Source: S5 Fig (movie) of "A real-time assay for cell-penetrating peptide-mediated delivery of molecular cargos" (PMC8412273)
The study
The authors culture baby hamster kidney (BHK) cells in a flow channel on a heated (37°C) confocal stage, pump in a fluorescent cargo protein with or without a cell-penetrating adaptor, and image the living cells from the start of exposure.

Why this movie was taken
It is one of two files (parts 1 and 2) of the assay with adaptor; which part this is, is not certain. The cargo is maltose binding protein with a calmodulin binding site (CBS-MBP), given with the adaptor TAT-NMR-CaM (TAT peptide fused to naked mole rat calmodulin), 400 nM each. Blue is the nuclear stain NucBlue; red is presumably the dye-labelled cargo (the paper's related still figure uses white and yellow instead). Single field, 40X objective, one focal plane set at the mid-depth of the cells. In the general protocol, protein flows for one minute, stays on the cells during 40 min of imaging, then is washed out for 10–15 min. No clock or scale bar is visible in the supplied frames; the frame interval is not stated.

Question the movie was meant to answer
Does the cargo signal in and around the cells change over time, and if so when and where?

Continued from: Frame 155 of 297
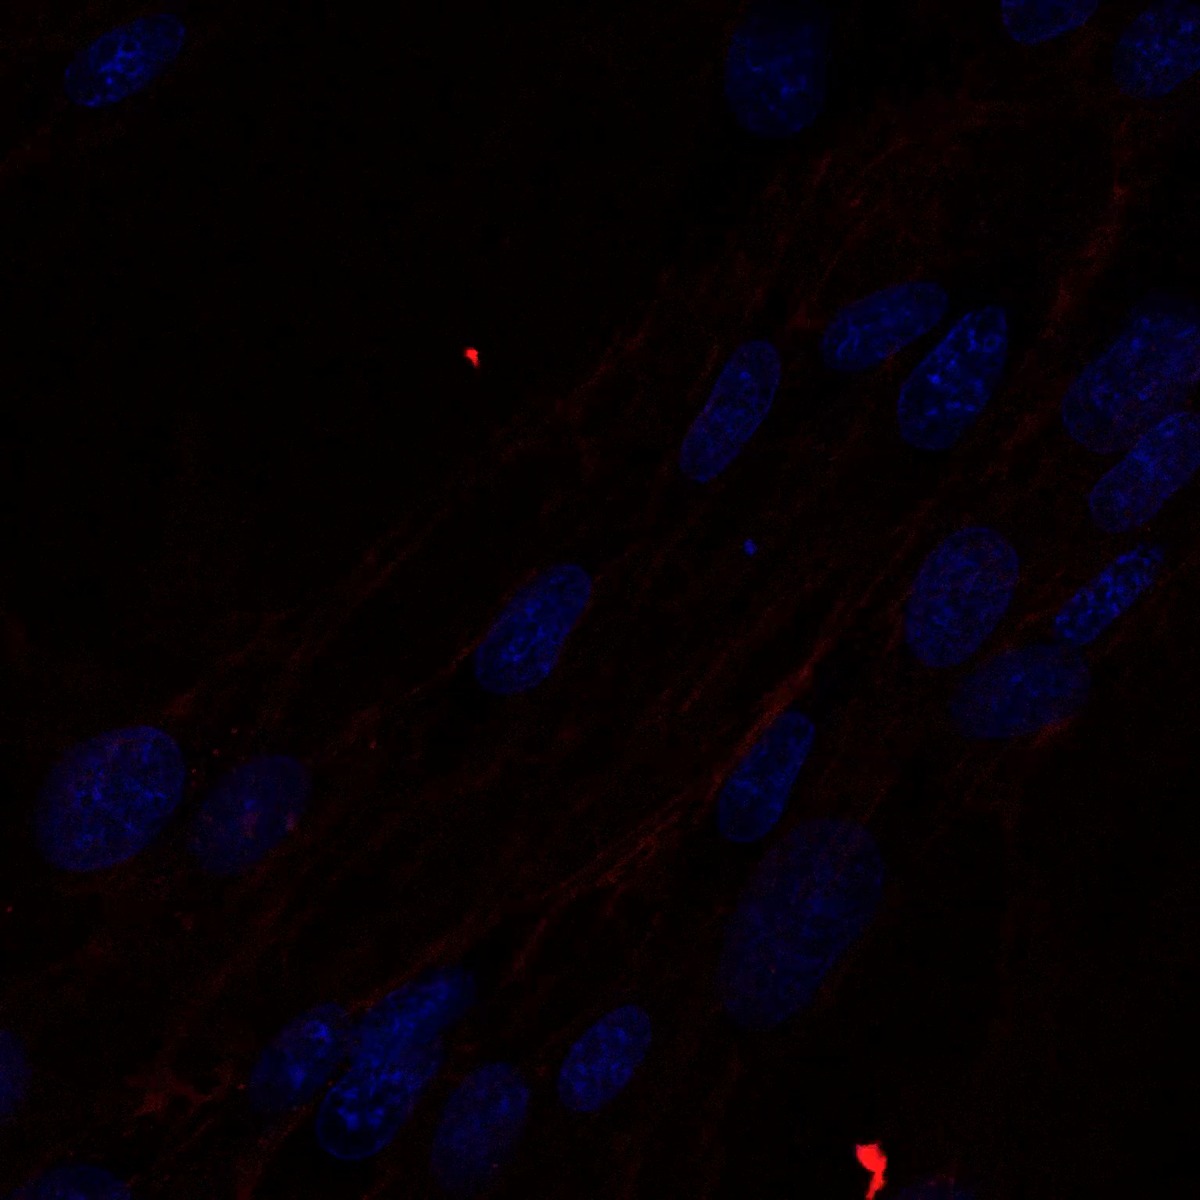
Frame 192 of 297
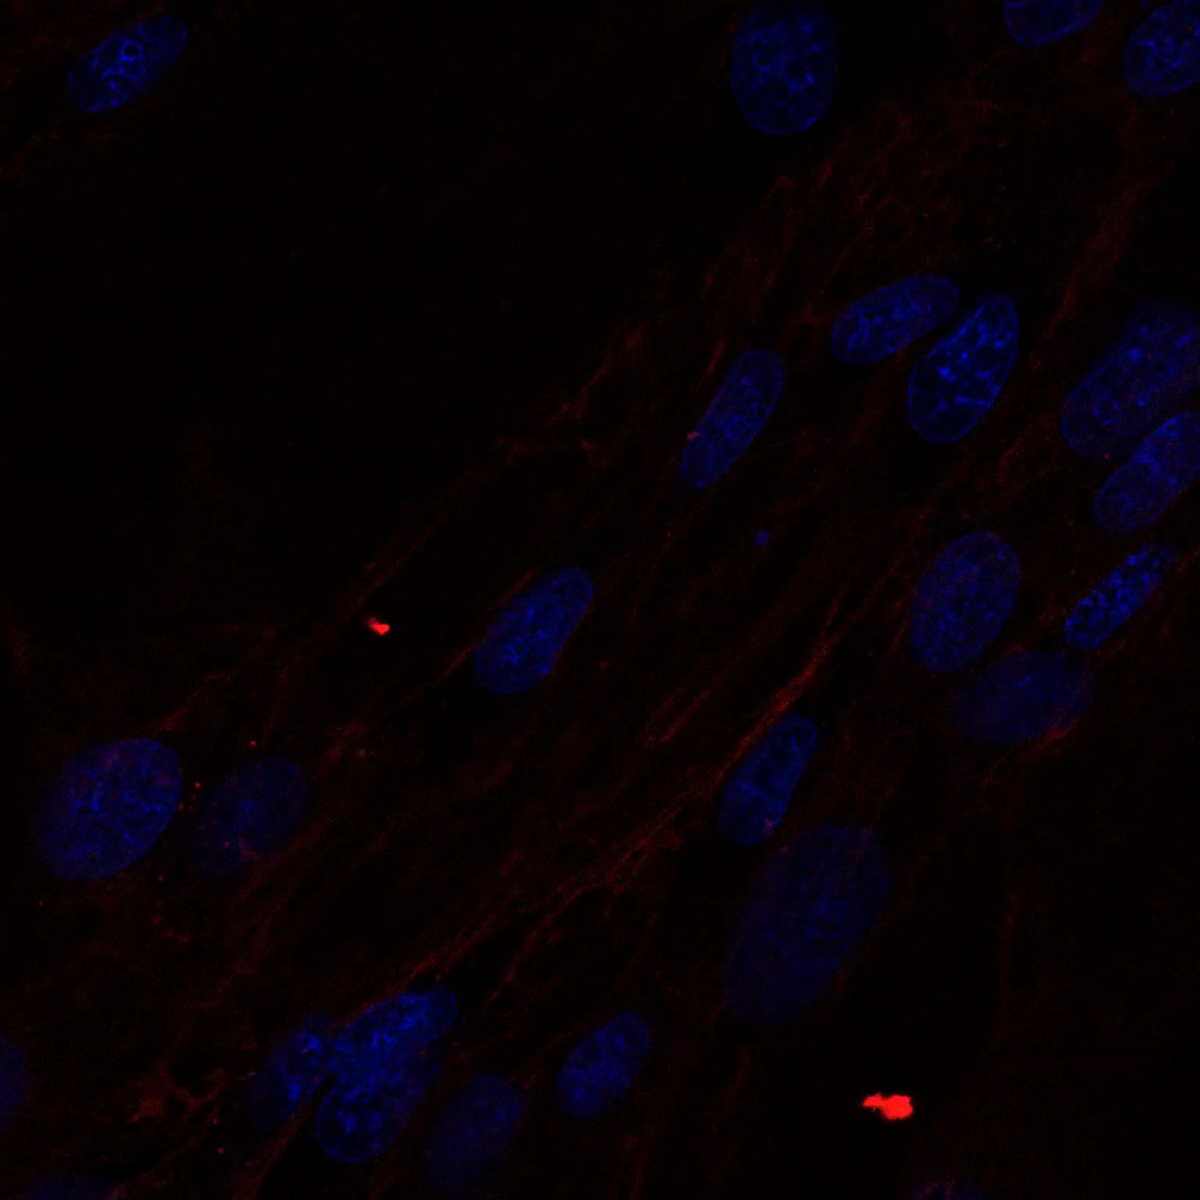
The BHK cells add cargo in two forms over this interval: border threads brighten further, and small anchored puncta roughly double in number across the cells. Between the leftmost pair, the faint row seen earlier has become several clearer specks, with others scattered nearby. That gain, against a level medium and with the flatter nuclei about as sharp at the end as at the start, makes bound complex being gathered into early endosomes more plausible, but small surface-bound aggregates could look alike. The long streak and mesh retain their layout while the streak brightens by about 15%. No cytosolic haze suggests endosomal escape.

Larger aggregates still wander. One speck creeps along the cell band through frames 161–180, then moves farther by frame 186 and is absent at 192, so lasting capture is not shown. The field-edge clump turns and moves fully into view, which corrects my reading that its head was fixed. Nuclei shift in different directions, as expected of living, crawling cells: the upper member of the overlapping pair slides until it meets its left neighbour. All keep interphase chromatin.

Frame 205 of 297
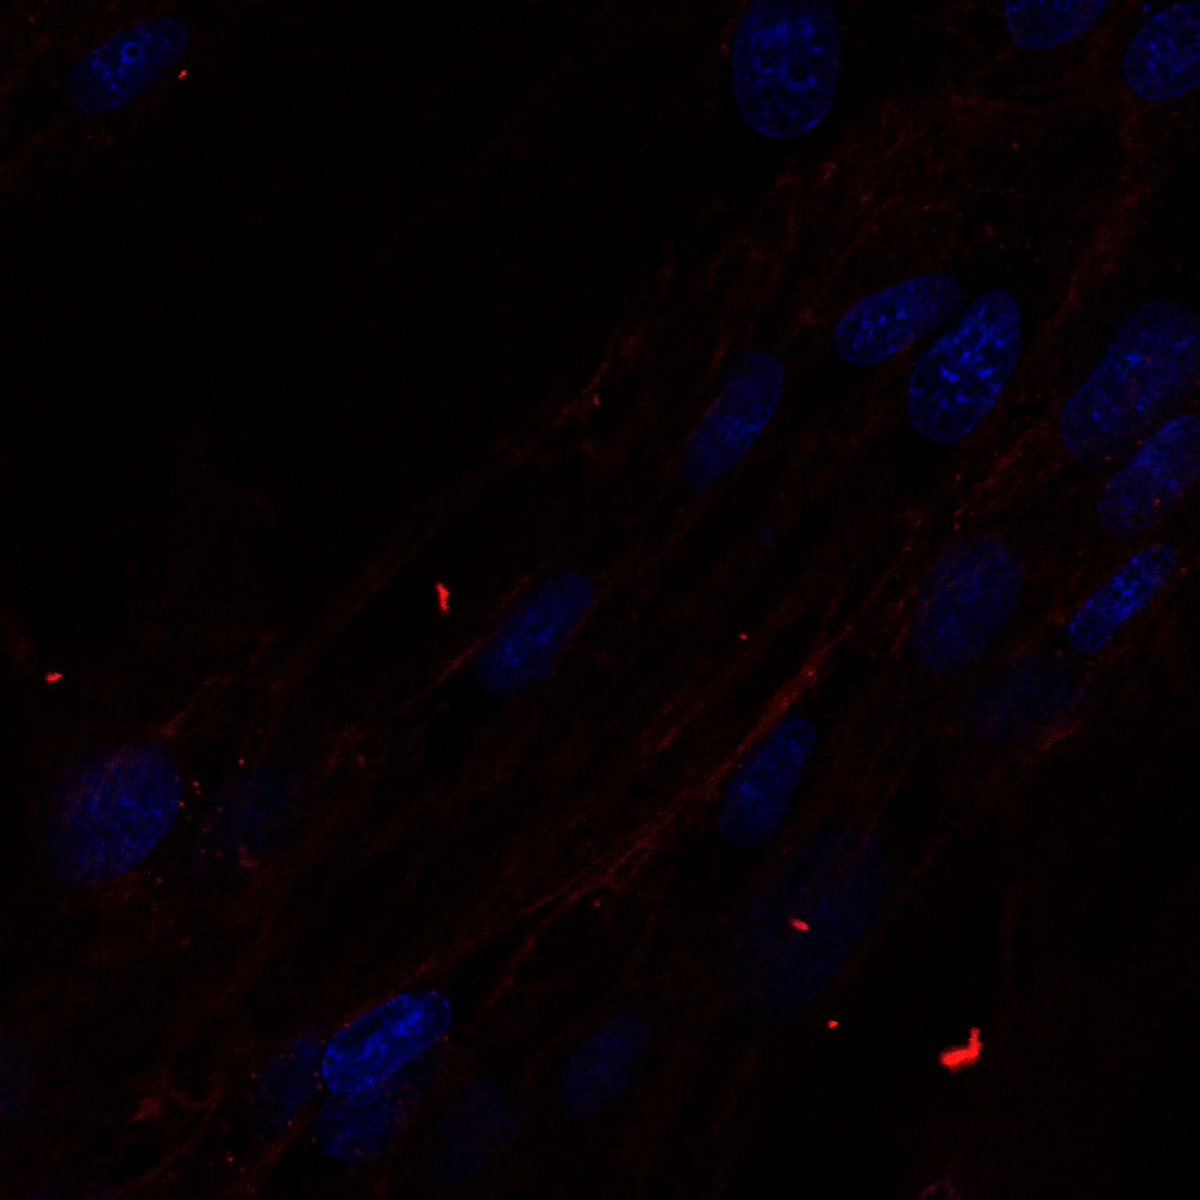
The BHK cells are probably retaining fine cargo particles while larger aggregates roam freely. Between the leftmost pair, several puncta keep nearly the same positions beside the larger nucleus as the smaller one fades from focus. Such stability argues against particles drifting in the medium and fits attachment to membrane or matrix, or early endosomes held within a cell. More puncta now dot the areas around the right-hand nuclei and the overlapping pair, but the accompanying focal shift may have revealed particles already there, so increased uptake is unproven.

Small aggregates appear and vanish across the band. The large clump tumbles and drifts, confirming that it is not firmly anchored. A rod appears over the large pale nucleus by frame 203, then turns and shifts slightly as that nucleus fades; it more likely touches the cell surface than lies in chromatin.

The long streak and mesh persist without cytosolic haze or clear nuclear filling, so endosomal escape remains undetected.

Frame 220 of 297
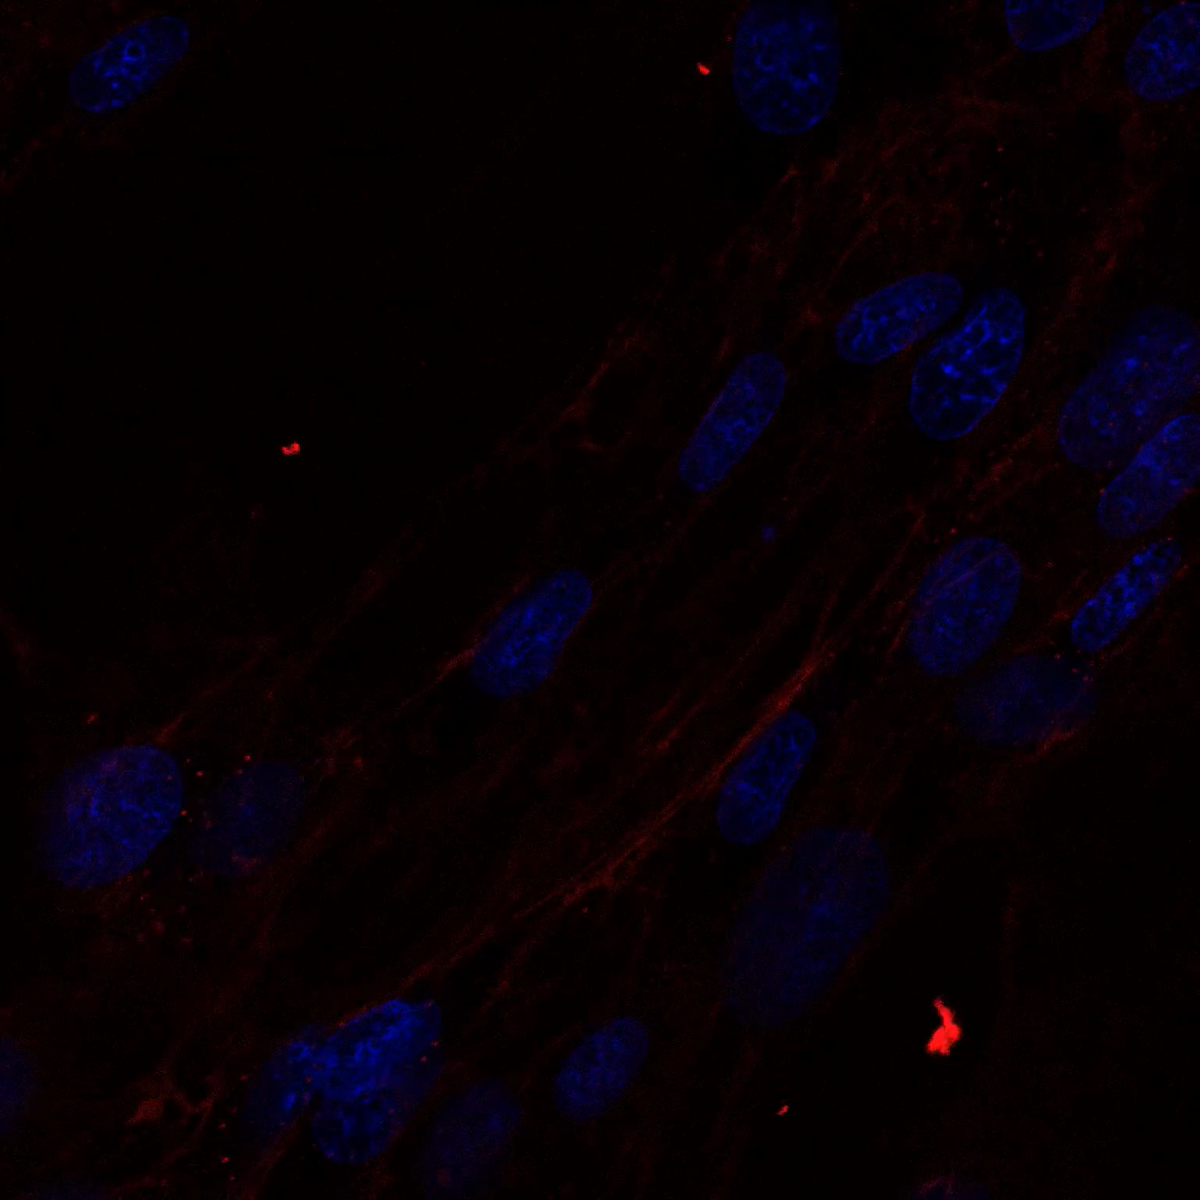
The BHK cells are holding on to fine cargo puncta and showing more of them, which makes early uptake somewhat more plausible. Between the leftmost pair, several specks stay beside the larger nucleus as the smaller one returns to focus, and more are visible below the pair. A focal shift alone therefore no longer explains them well; early endosomes or particles stuck to membrane or matrix remain possible.

The rod over the large pale nucleus drifts to its edge by frame 208 and is gone by frame 210, as expected of brief surface contact rather than burial in chromatin. Other small aggregates also come and go, while the large clump keeps tumbling within a small area, perhaps because its size slows diffusion.

Cargo threads cross the oval nucleus beside the speckled one, fitting membrane or matrix above or below it. The upper member of the overlapping pair now lies across its left neighbour, so three nuclei at different heights form one group, as expected if one cell crawls over the others. The long streak persists, with no cytosolic haze to suggest endosomal escape.

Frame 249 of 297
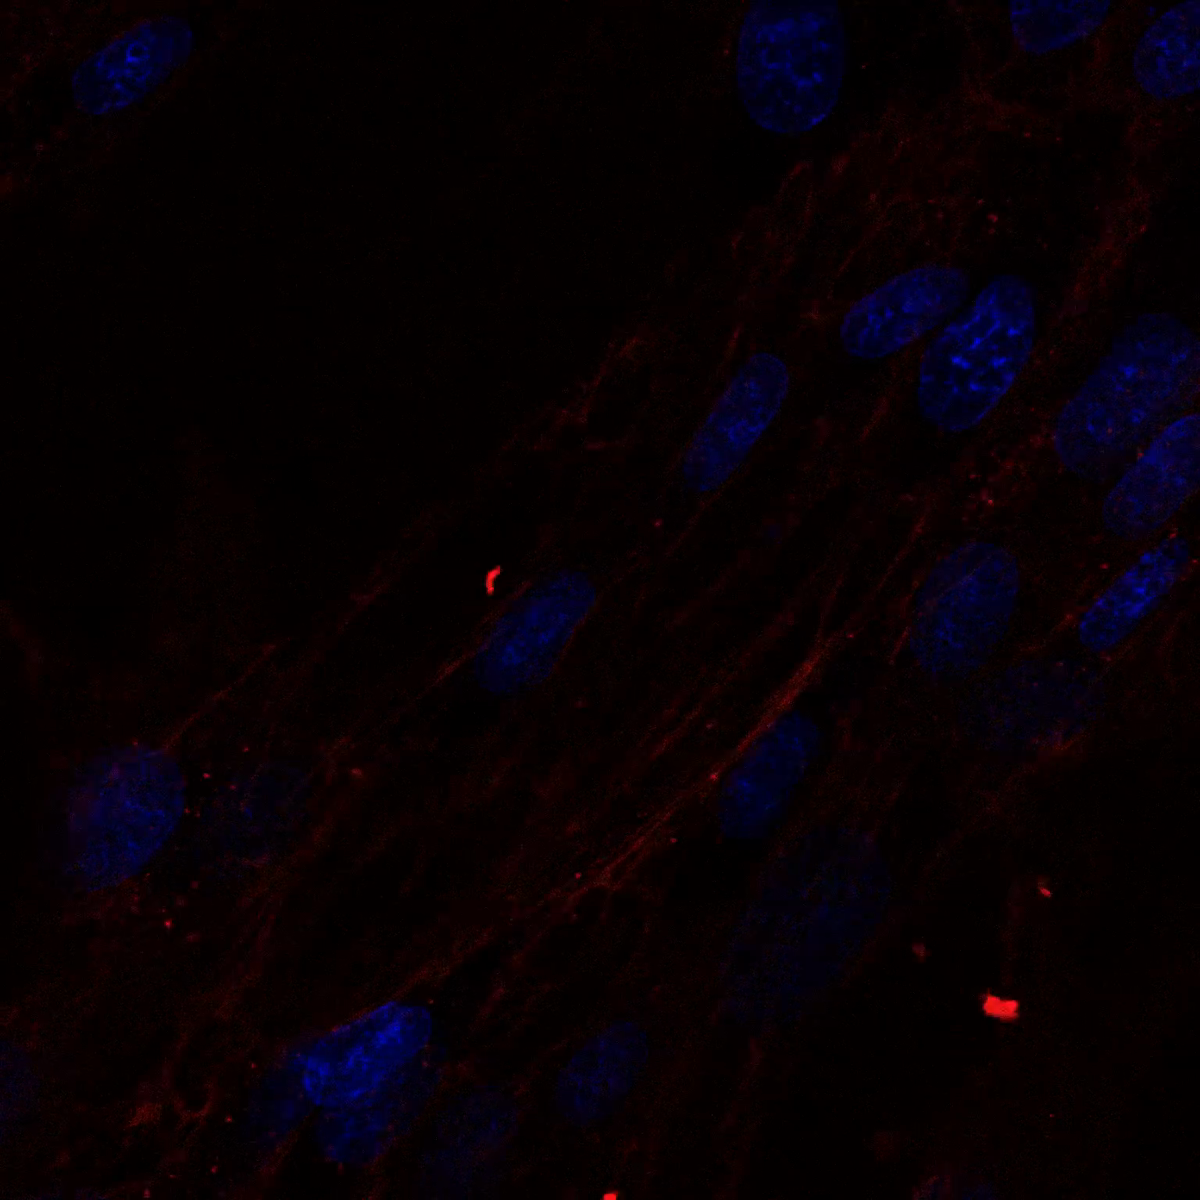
The BHK cells are showing discrete cargo puncta in more places, the pattern expected if bound complex is being gathered into early endosomes, although small surface aggregates would look alike. From about frame 235, specks appear along the long streak and beside the central nuclei. They are harder to see at frame 244, when the flatter nuclei sharpen, and clear again at 249, when those nuclei fade. Many therefore probably sit at a different height, so part of the apparent gain is focal. Puncta beside the leftmost pair persist, and those near the right-hand nuclei look more numerous.

The streak and mesh hold their layout, without cytosolic haze, so endosomal escape remains undetected.

Larger aggregates stay mobile: a rod turns while edging toward the nucleus at the cell band's border during frames 239–249, and a speck over the large pale nucleus at 244 is gone from there by 249, again fitting brief surface contact. The large clump keeps tumbling.

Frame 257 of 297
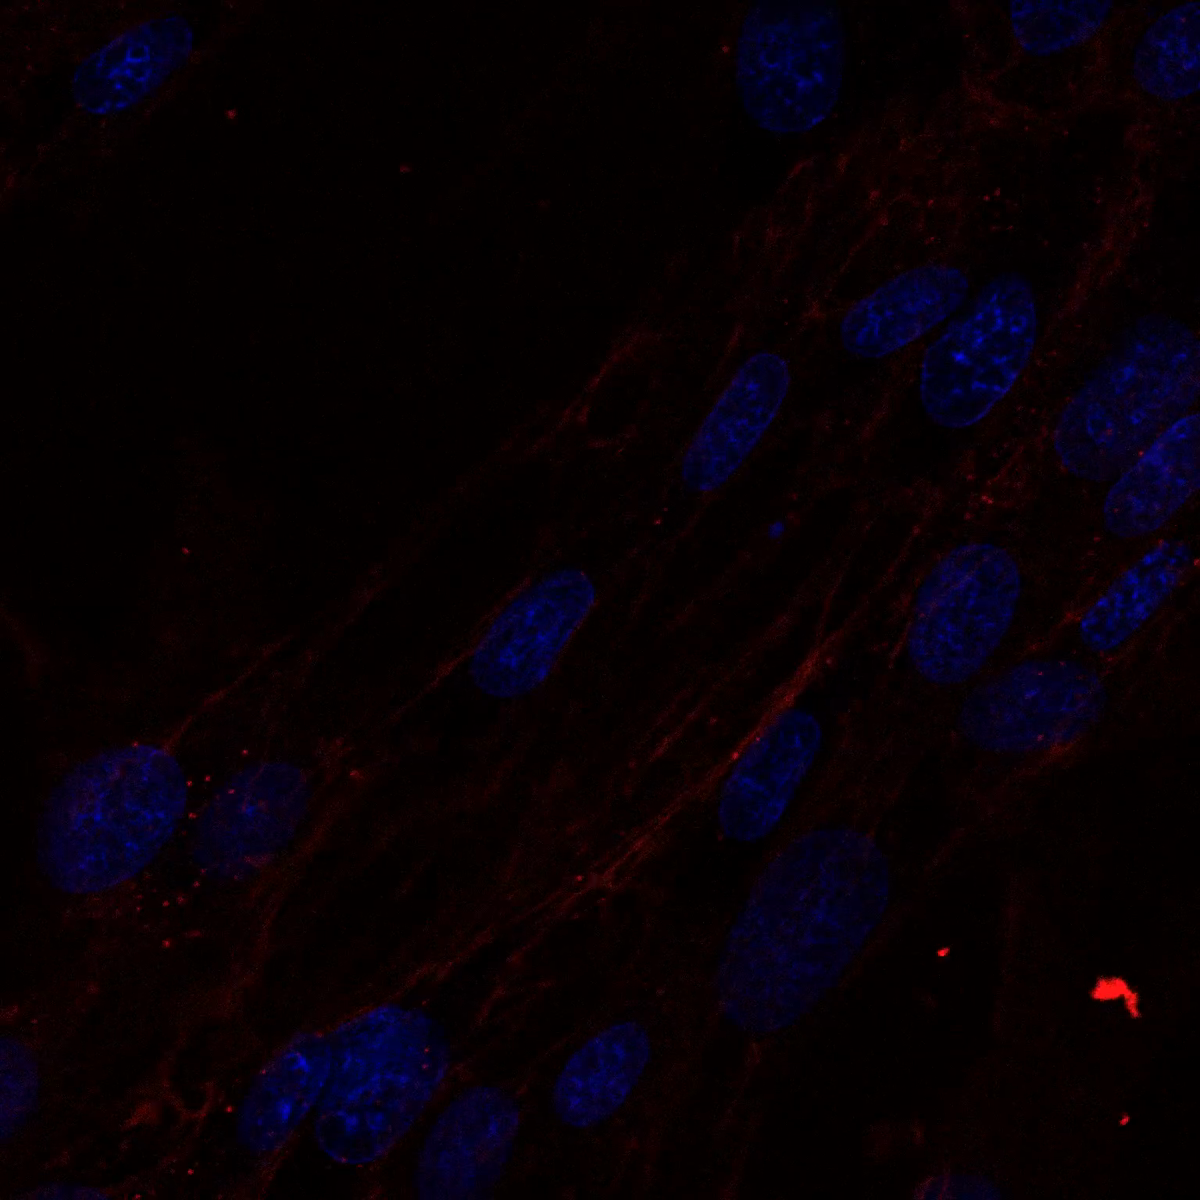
The BHK cells are probably holding fine cargo puncta at cell depth, a pattern that fits early endosomes better than debris above them. Between and below the leftmost pair, puncta keep nearly the same positions and look more numerous as the flatter nuclei sharpen, though particles on the lower membrane or matrix could do the same. Specks along the long streak also remain visible, which weakens my view that many lie at a different height from these nuclei. With focus shifting again, the net gain is uncertain. The streak and mesh hold, without cytosolic haze or nuclear filling.

The rod beside the nucleus at the cell band's border turns in place, then fades and is gone by frame 256, so contact brought no visible lasting capture. The large clump moves quickly away from the large pale nucleus until frame 253, then stalls, its outline changing from compact to bent as it turns or flexes. Its excursion shows it was never confined to a small area.

